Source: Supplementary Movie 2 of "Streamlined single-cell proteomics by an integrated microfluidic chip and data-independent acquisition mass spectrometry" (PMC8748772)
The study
The authors build a PDMS microfluidic chip in which small numbers of mammalian cells are isolated, imaged, counted, lysed and digested, and the peptides desalted, for mass spectrometry.

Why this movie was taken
It is part of the basic description of the chip's first step, cell loading. A suspension of PC-9 cells (human lung adenocarcinoma line) is pushed by pressure (3 psi in the methods) through chambers holding 10, 50 or 100 traps. Each trap is a pair of wedge-shaped pillars; the pillars are spaced by 5 µm. Imaging is bright-field on an inverted microscope, with no fluorescent marker or stain mentioned. The chambers appear to be shown one after another, with a label at top left ("10 cell" in the first frame, "100 cell" in the last); the label gives the chamber type, not a count of cells present. It is described as time-lapse; no clock is printed and the frame interval is not stated. Scale bar 150 µm.

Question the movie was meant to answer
What happens to the cells as they flow through chambers with different numbers of traps, and how are the traps occupied over time?

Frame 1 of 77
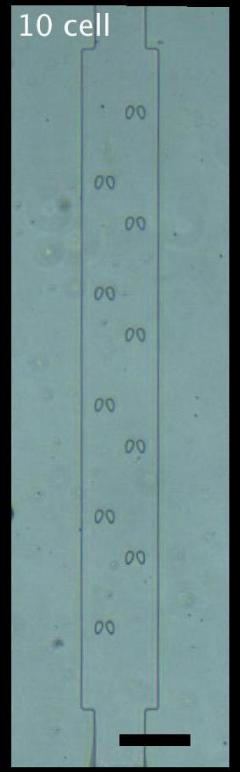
PC-9 cells are epithelial lung adenocarcinoma cells that normally spread on a surface. Once detached into suspension, such cells typically round up under cortical actomyosin tension into spheres roughly 15 to 20 µm across. Here pressure will carry them past paired pillars separated by only 5 µm. Fluid can pass through that gap, but a cell must deform strongly to follow, and its cortex and stiffer nucleus should resist. A cell carried into a trap should therefore lodge there passively, without needing adhesion or migration. In other hydrodynamic traps, a lodged cell raises the resistance of its gap and diverts flow, and later cells, around it. That would favour one cell per trap, although doublets or a cell squeezing through remain possible.

The movie tests how reliably trap number sets the number of cells held, which matters because these cells will later be lysed and digested for proteomics, so the count sets the protein input.

At this moment the chamber holds no recognisable cells. All ten traps, staggered in two columns, are empty, and the open lanes beside them contain no rounded, refractile bodies. The scattered specks are much smaller than a cell or lie outside the channel. This is the unloaded baseline; flow itself cannot be judged from one frame.

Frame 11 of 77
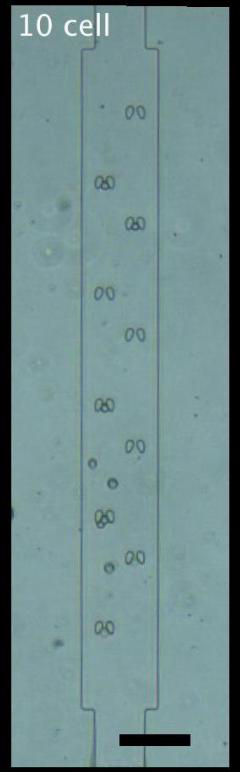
The pressure-driven suspension is now delivering PC-9 cells, and the traps are capturing them one by one. Five of the ten clearly hold cells. The two captures nearest one end came first, then two farther along, then one in the opposite column. The cells lodge in the wider mouth between the pillars, so flow probably enters from that side and presses each against the 5 µm gap.

A sixth trap, second from that end, is not truly empty: a faint, low-contrast body settled in its mouth early in the interval and stayed. The captive in the end trap is also pale. Such bodies may be leaky or dying cells, though bright-field cannot say.

All five clear captures stayed once made, and the free cells are still round, roughly 20 to 27 µm across including their dark rim. This fits passive jamming: the cortex and nucleus probably resist being squeezed through, with no need for adhesion.

Capture is incomplete, since free cells travel the open lanes past empty traps, probably on streamlines that miss the gaps. Four of the five clearly filled traps are in one column, but so few captures could reflect chance.

One occupied trap now has a second cell touching the first, so occupancy does not always exclude another cell. It may be only passing.

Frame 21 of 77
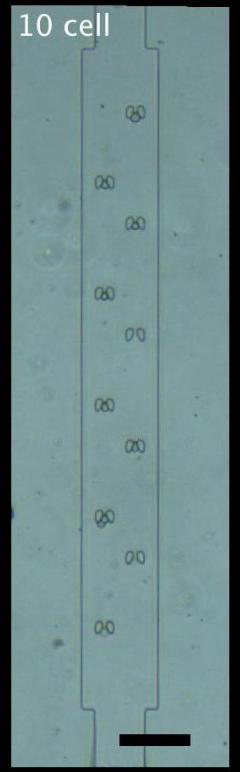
The chamber keeps filling by passive capture: PC-9 cells now clearly occupy eight of the ten traps, up from five, and the faint body persists in a ninth. A mid-chamber trap filled first, then one in the opposite column, then the trap at the far end. None of the earlier captives escaped, so the gaps keep holding cells against the flow.

Free cells turn up near the far end and in its narrow channel, which, with captives seated on the opposite-facing mouths, suggests that end is downstream. The last trap filled while a trap upstream of it stayed empty, and cells had already slipped past it. Capture therefore looks probabilistic, probably set by which streamline carries each cell. One column is full and the other holds three clear cells plus the faint body, so there is no firm sign of a column bias.

The second cell at the doublet trap has stayed put, so it was not merely passing: the first cell did not divert it, and eight filled traps hold at least nine cells. By contrast, two cells that reached the filled trap nearest the inlet soon disappeared from it, presumably carried on by the flow. The newest captive sits shallowly in its mouth, perhaps because it is larger or less deformed.

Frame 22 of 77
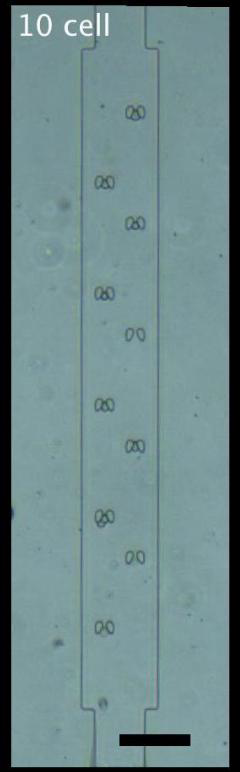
A fresh PC-9 cell is just entering the chamber while the eight clearly filled traps hold their cells. It was absent a frame ago and now lies just inside the chamber, where the narrow channel opens at the end that the trap mouths face, which fits that end being the inlet. It is slightly blurred and elongated along the flow axis, probably from motion or from being out of focus rather than true deformation.

This cell is roughly in line with the full column, whereas the one clearly empty trap is in the other. It may be deflected by the occupied traps or add another doublet, but its path is not yet visible. The existing doublet and the faint body persist.

The newest captive, at the far end, now appears seated deeper between its pillars. Flow has probably pressed it in as its cortex yielded, so its shallow position earlier may have been an early stage of jamming rather than a sign of larger size or stiffness.

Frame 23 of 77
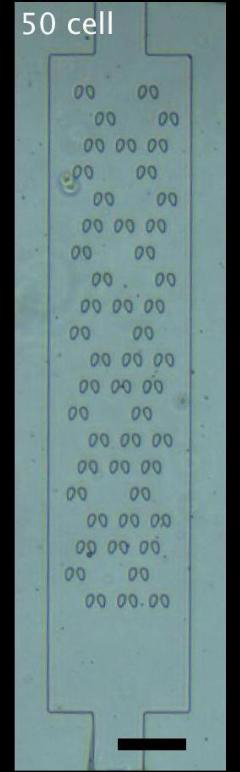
The movie has moved to a separate, 50-trap chamber before its traps have loaded, so the vanished PC-9 cells did not escape. The 10-trap series ended with eight traps clearly filled, one of them holding a doublet, and a faint body in a ninth; the fate of the cell just entering was never shown.

No trap here clearly holds a cell. The dark specks at a few pillars are much smaller than a cell. The bright, two-lobed body beside one trap near the far end is about 40 µm or more across, too large for a single PC-9 cell. It may be an out-of-focus clump or debris, and whether it moves will help tell.

The trap mouths face the same end as before, probably the inlet. Rows of two and three traps are offset sideways, so a cell missing one row may meet a gap in the next. This should give each cell more chances of capture, though open lanes remain, especially along the walls.

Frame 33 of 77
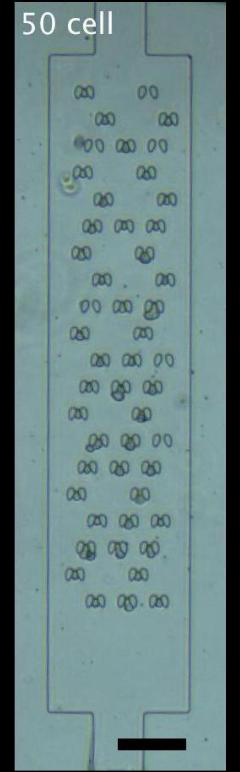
PC-9 cells have filled about 44 of the 50 traps, again by passive jamming. More than half were occupied soon after loading began, then capture slowed as few empty mouths remained. Traps near the far end filled early while some nearer the inlet stayed empty, so filling is not strictly sequential. Five of the six empties are outer traps in three-trap rows, perhaps because more flow passes along the walls.

One trap failed to hold its cells. A middle trap in the inlet half lost two captives in turn. The first was gone one frame after it appeared. The second sat unusually deep, advanced about 8 µm toward the narrow tip, bulged out on the outlet side and then vanished. That forward course strongly suggests it squeezed through the 5 µm gap, its nucleus presumably deforming under pressure; the first may have done the same. The trap stayed empty until another cell, filling more of the mouth, lodged and held, so smaller or softer cells seem likeliest to slip through. The earlier impression that captives never escape does not hold in this chamber.

Doublets persist at several traps, so about 44 filled traps hold more than 44 cells. The two-lobed body never moved, favouring stuck debris or a clump.

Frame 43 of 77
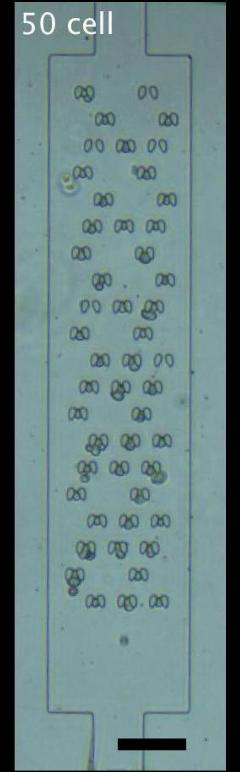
Loading has shifted from filling empty traps to stacking PC-9 cells on occupied ones. Only one more trap fills, an outer one in the inlet half, bringing occupancy to about 45 of 50, with no clear escapes. Meanwhile, extra cells settle at about six filled traps, one of these additions being a large pale body, and a left-hand trap near the inlet gains two in succession. Cell number is therefore probably rising faster than trap occupancy.

A captive evidently does not block its trap completely. Residual flow around it probably presses later cells against it, and cell–cell stickiness may help, though bright-field cannot separate the two. Contact need not hold: a pair lodged briefly between two mid-chamber traps and then moved on. Its cells were touching, so some may arrive as clumps.

Four of the five empty traps now lie in the outlet half and the fifth is near mid-chamber; four of the five are outer traps in three-trap rows. They stay empty although cells still reach the outlet end, which fits streamlines bypassing them better than a shortage of cells.

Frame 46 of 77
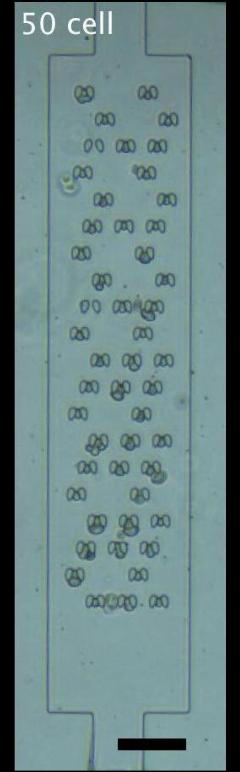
Capture of PC-9 cells in empty traps has resumed alongside stacking: three more outer traps fill, two near the outlet and one at mid-chamber, bringing occupancy to about 48 of 50. The two still empty are outer traps on the same side, both in three-trap rows of the outlet half. So the late-filling traps were not shut off from cells; flow probably just delivers cells there less often.

Stacking continues as large cells settle on two filled traps near the inlet and another on a filled trap at the outlet end. It is also reversible: a small third cell has left its stack near the inlet, and another small extra cell has left a nearby trap. Flow probably swept them off, which suggests weak contact rather than firm cell–cell adhesion.

A pale, lobed body, probably a clump or debris, has wedged in the open lane between two first-row traps and stayed, so jamming is not confined to trap mouths.

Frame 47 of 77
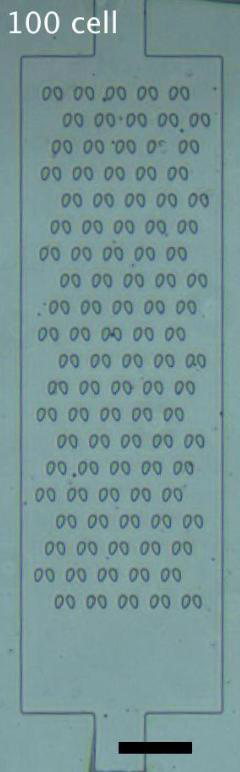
The movie has moved to a separate 100-trap chamber that PC-9 cells have not yet entered, so the cells and stacks of the 50-trap chamber were not released. That series ended with about 48 of 50 traps filled, and extra cells on several of them. How stable its last stacks and the wedged clump were was not shown.

Here no trap holds a recognisable cell, and the scattered specks are much smaller than one. The twenty rows of five traps again open toward the same end, probably the inlet. One trap in the third row from the outlet end seems to have an incomplete pillar, so it may not hold a cell.

Lanes between neighbouring traps look only about one cell wide, while those along the walls are wider. Single cells should pass between traps, but clumps could jam there. If the earlier pattern holds, cells carried along the walls will be captured least often.

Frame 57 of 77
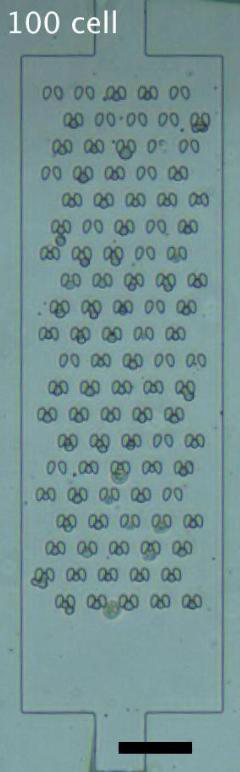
The 100-trap chamber is loading by passive jamming. PC-9 cells and a few pale bodies now occupy about 80 of the traps, with most captures early in the interval. Filling is biased toward the inlet: the four rows nearest it are full, while the four nearest the outlet are only about half full, probably because upstream traps remove cells first. About one trap in five is empty in the outer columns and in the inner ones alike, so my prediction that wall-side traps would fill least is not supported.

Doublets formed while many traps were still empty and several persist, so stacking does not require a nearly full array. Other extra cells touched filled traps and moved on, and a cell that paused by the damaged trap was not held.

Several pale bodies have jammed too. The largest, about 35 µm across or slightly more, is wedged in the lane between two first-row traps; two others sit on traps that already held a cell, and some fill otherwise empty mouths. They may be swollen, dying cells or loose clumps; without a viability stain, this is a guess. If so, occupied traps may differ in protein content.

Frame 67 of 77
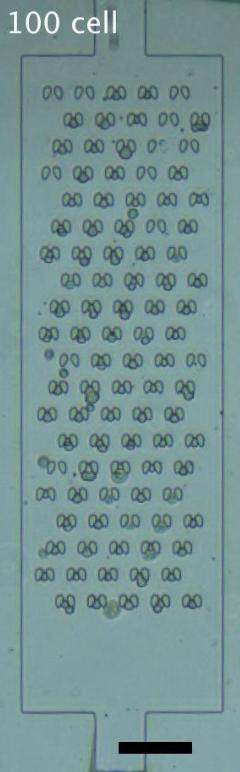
PC-9 cells keep filling the 100-trap chamber, but more slowly: about eight more traps have captured one, bringing occupancy to nearly 90. The new captures are spread along the array, including two in the row next to the outermost outlet row. Most remaining empties are still in the four outlet rows, yet free cells reach and leave through that end. Upstream depletion alone therefore cannot explain them; the streamlines probably carry some cells past open mouths. Two left-hand wall traps farther upstream stay empty while cells pass beside them, so the wall-side disadvantage I set aside may still exist locally.

Stacking continues and remains reversible. A large extra cell has stayed on a filled trap in the inlet half, whereas several earlier extras have been swept off and the newest contacts may be transient. The seated cells mostly hold, without clear escapes. The large pale bodies also remain jammed, with no visible bursting, so their viability is still unresolved.

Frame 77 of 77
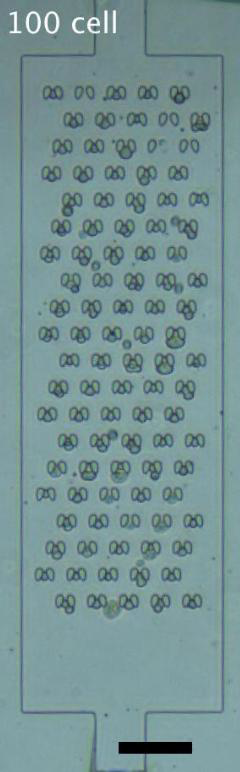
The 100-trap chamber is nearly full: PC-9 cells have taken about eight more traps, bringing occupancy to roughly 95. Four filled early in the interval, including the two upstream wall-side traps, so their disadvantage was delay rather than exclusion. The last clear empties, including the damaged trap, are all in the three outlet rows. Cells still pass through, so capture there probably depends on chance approaches to the mouths.

Three large bodies, probably clumps or oversized cells, have also jammed onto already filled mid-chamber traps and stayed. One shifted from an irregular overhang to a rounded, deeper seat, suggesting flow is pressing and reshaping it. Conversely, the pale body and small cell hanging from a neighbouring row were swept away, so stacking remains selective and reversible.

Seated cells show no clear escapes. Trap number therefore sets approximate loading, but doublets and clumps mean actual cells must be counted. Retention after loading is not shown.

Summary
Detached PC-9 cells behave here as soft, round particles. Pressure carries them into wedge-shaped mouths, where the 5 µm gap passes fluid but usually stops a cell, probably because its cortex and nucleus resist squeezing through. Capture therefore needs no visible spreading or migration, though adhesion was not tested.

The frame interval is unknown, so times are frame numbers. In the 10-trap chamber (frames 1–22), clear occupancy rose from zero to five traps by frame 11 and eight by frame 21, with a faint body in a ninth from frame 4. The 50-trap chamber (frames 23–46) held about 44 occupied traps by frame 33 and 48 by frame 46, as extra cells increasingly stacked on captives. The 100-trap chamber (frames 47–77) had about 80 occupied by frame 57, 88 by frame 67 and 96 at the end. Its inlet rows filled first. Captives mostly stayed, but one trap in the 50-trap chamber lost two in turn, at least one probably through its gap, and stacked cells were sometimes swept away.

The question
The movie answers this partly. It clearly shows cells lodging singly at trap mouths, bypassing others and gradually filling most traps: frames 1–22 for 10 traps, 23–46 for 50 and 47–77 for 100. The larger arrays filled quickly, then slowed as empty mouths became scarce. Final occupancy was eight of 10 (nine with the faint body), about 48 of 50 and about 96 of 100, but one run of each, of unknown duration and cell supply, cannot show that trap number caused any difference. Occupancy is also not cell count: doublets (frame 22), stacks (frame 43) and large bodies (frame 77) add material. Rates, repeatability and retention once flow stops remain unanswered.

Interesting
First, one trap in the 50-trap chamber lost two captives. The first was gone by frame 25; the second moved steadily to the narrow tip over frames 26–29, bulged out on the outlet side and was gone by frame 30. I am fairly confident the second squeezed through; the first left between frames, so its route is unknown. They may have been smaller, or had a softer nucleus or cortex, or this gap may be slightly wide, although a later captive held. Imaging faster with a nuclear dye, measuring the gap, and varying pressure or lamin A/C level would test this.

Second, some extra cells stayed on captives while others were swept off (frames 33–77). Residual flow could press them on, or cadherin contacts or incomplete dissociation could hold them. That contacts are often reversible is clear; the mechanism is not. Calcium chelation, E-cadherin blocking and brief flow reversal would separate these.

Third, pale captives and large bodies jammed among the cells, and one large body reshaped from irregular to rounded (frames 70–71). They may be swollen dying cells, clumps or unusually large, possibly polyploid, cells. I am unsure which. In the companion lysis movie, which appears to show the same 10-trap run, the two pale captives darken and then clear when lysis begins, which fits cellular material. Viability, membrane and DNA stains would distinguish the possibilities and show whether protein input per trap varies.

